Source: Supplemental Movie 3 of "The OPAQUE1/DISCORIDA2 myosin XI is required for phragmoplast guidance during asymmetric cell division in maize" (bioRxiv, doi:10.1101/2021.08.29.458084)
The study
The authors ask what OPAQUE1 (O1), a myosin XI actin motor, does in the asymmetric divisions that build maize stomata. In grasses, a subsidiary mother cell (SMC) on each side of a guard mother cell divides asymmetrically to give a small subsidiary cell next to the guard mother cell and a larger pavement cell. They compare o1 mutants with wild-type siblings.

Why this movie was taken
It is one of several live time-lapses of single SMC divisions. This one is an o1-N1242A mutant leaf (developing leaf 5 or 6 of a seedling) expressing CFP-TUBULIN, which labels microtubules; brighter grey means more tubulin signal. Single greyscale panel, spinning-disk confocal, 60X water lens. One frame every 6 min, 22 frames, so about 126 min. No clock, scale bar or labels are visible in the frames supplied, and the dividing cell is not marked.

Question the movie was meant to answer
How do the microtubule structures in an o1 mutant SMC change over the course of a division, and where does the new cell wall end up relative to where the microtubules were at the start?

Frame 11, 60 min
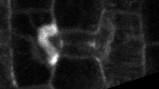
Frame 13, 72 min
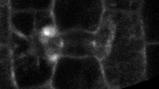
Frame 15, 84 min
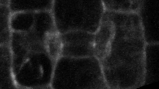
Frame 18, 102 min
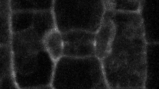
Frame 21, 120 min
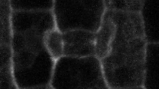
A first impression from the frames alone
The lasting shoulder may come from a mid-phragmoplast kink formed before any edge left the wall. Seen: the smooth C of 48 min becomes lopsided by 54-60 min, with a bulge near the upper GMC corner and a lower arm collapsed toward the GMC. The final cell has the same plan, broad near the upper corner and tapering to the lower. The shoulder at 120-126 min lies near the apex of the 60 min kink, as well as near the displaced upper mass of 66-78 min. Inference: the final shape may record buckling of a young plate held at both ends, rather than a late-wandering edge. This alternative weakens the notes' reading of the shoulder as a guidance scar.

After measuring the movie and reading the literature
New plant wall bends early, then mostly straightens
In one dividing leaf cell of a maize mutant, the microtubule scaffold building the new wall folds into a lopsided hook while both visible edges still touch the old wall, but much of that fold relaxes, so the finished wall is only a weak and ambiguous record of it.

What could not be tested comes first: there is no plate marker, full z-stack or nuclear marker, and only one cell was measured.

When a maize subsidiary mother cell divides, a phragmoplast (a microtubule scaffold) lays down a curved wall round the side of the guard mother cell. In o1 mutants it often goes astray after touching the correct site. The first reader proposed that the lasting lopsidedness of the new cell in Movie S3 comes from an early kink in the middle of the phragmoplast, before any edge left the wall.

The kink is real in this cell. After drift correction, midline asymmetry rises from 0.04 of the chord at 42 min to 0.12 at 48 and 0.28 at 60 min; one wild-type cell (Movie S1) settles to zero. Focus shows no step. At 48-60 min both in-plane edges reach the old wall, within about two pixels of the preprophase-band rows. The fold therefore precedes visible edge loss. The supposedly wandering upper mass of 66-72 min sits where the upper arm already lay at 48 min, though at 72 min it stops about three pixels short of the wall, so a late contribution remains possible.

The second half of the claim is weaker. The final wall leans the same way, but its asymmetry is 0.10-0.13, less than half the peak and the same as at 48 min. Its apex lies some four to six rows below the kink apex. Shape matching is split: a polar trace favours 60 min over 48, a chord trace the reverse. So the fold mostly relaxed; the wall may keep part of it, or return to the plan it had before. The dark pocket presumed to hold the nucleus shifts with the fold, so nucleus and plate cannot be separated. Buckling is untested, and an edge lost above or below this section cannot be excluded.

The fold is not general. It is absent from Movie S2, the other o1 time-lapse, and by eye present in one of two misguided cells of Supplemental Figure 8. The paper calls Movie S3 a small, late misguidance and says misguided phragmoplasts become twisted. In the passages read it does not measure folding or relate it to final shape, and the other papers opened do not either. The published version was not read. This is a modest refinement of a known defect: in one cell, folding came before visible edge loss and was largely undone. Tracing midlines in z-stacks of the paper's 28 misguided o1-N1242A cells would test it.

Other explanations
1. Late-wandering upper edge makes the shoulder. For: at 72 min the upper mass ends about 3 px short of the wall and outlasts the lower one; the 66 min outline is closer to the final wall than the 60 min one; the point of greatest polar radius on the final wall, about 45 degrees up, lies near the 72 min mass. Against: asymmetry is already maximal at 60 min with the edge on the wall, and the mass centroid hardly moves. Sole cause about 0.1; late contribution about 0.4.
2. Shape set by 48 min, kink a passing excursion. For: 0.12 at 48 min against 0.10-0.13 at the end. Against: one frame; polar correlation with the final wall is lower at 48 than at 60 min. About 0.35.
3. Subsidiary nucleus or cytoplasm moulds plate and wall. For: the dark pocket moves from row 44.8 (48 min) to 39-40 (54-66 min), then back to about 43-44. Against: no nuclear marker, and the pocket could follow the plate. About 0.3, compatible with the main reading.
4. Out-of-plane loss: the phragmoplast is a ring, and an edge above or below may already have left the site. Movie S4 and Figure 4F show off-site phragmoplasts in 3-D views. The number of planes in S3 is not stated in its legend. About 0.35; cannot be excluded.
5. Drift or focus artefact. Against: wall landmarks stay within about 1 px over 42-72 min while the lower arm moves 4-5 px. About 0.03.
These overlap and do not sum to one.

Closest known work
Nearest: source preprint 10.1101/2021.08.29.458084 (opened). Same: same movie; twisted and misguided phragmoplasts; V shape drawn in Supplemental Figure 8D. Left as new: in one cell, a timed, measured fold that precedes visible edge loss and mostly relaxes.
PMC10291019 (passages opened): commentary on the published paper; misguidance after initial contact; no shape analysis in the passages read. The published paper itself (Nan et al. 2023) was not found by search and not read.
PMC13579333 (passages opened): stronger o1 alleles, about 60% misoriented phragmoplasts; no fold-to-wall tracing there.
PMC11234383 (passages opened): TAN1 at aberrant plate fusion sites; edges, not the plate's middle.
PMC8825336 (passages opened): model in which a spreading/stabilising force is needed for plate maturation; membrane sub-structure, not this fold.
PMC4171706 (search abstract only): myosin VIII and actin guide the phragmoplast edge.
Searches for curved, buckled or nucleus-moulded plates found no match.

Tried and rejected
Shape matching as a discriminator: polar trace favours 60 over 48 min (correlation 0.95 vs 0.74; RMS 2.1 vs 2.7 px), chord trace does not (0.89 vs 0.90; 2.6 vs 2.2 px). No verdict drawn. Turning angle along the midline was too noisy where the trace jumps (frame 13). Chord traces at 72 min jump to the GMC wall at about two points, so that value is weak (its chord RMS, 4.2 px, is inflated; polar RMS is 1.2 px). Wild-type frame 18 (0.20) I take as a failed trace, with almost no plate signal; it goes against a flat control if not. S2 was judged by eye, as its plate leaves the chord. No micron values: S3 carries no scale.

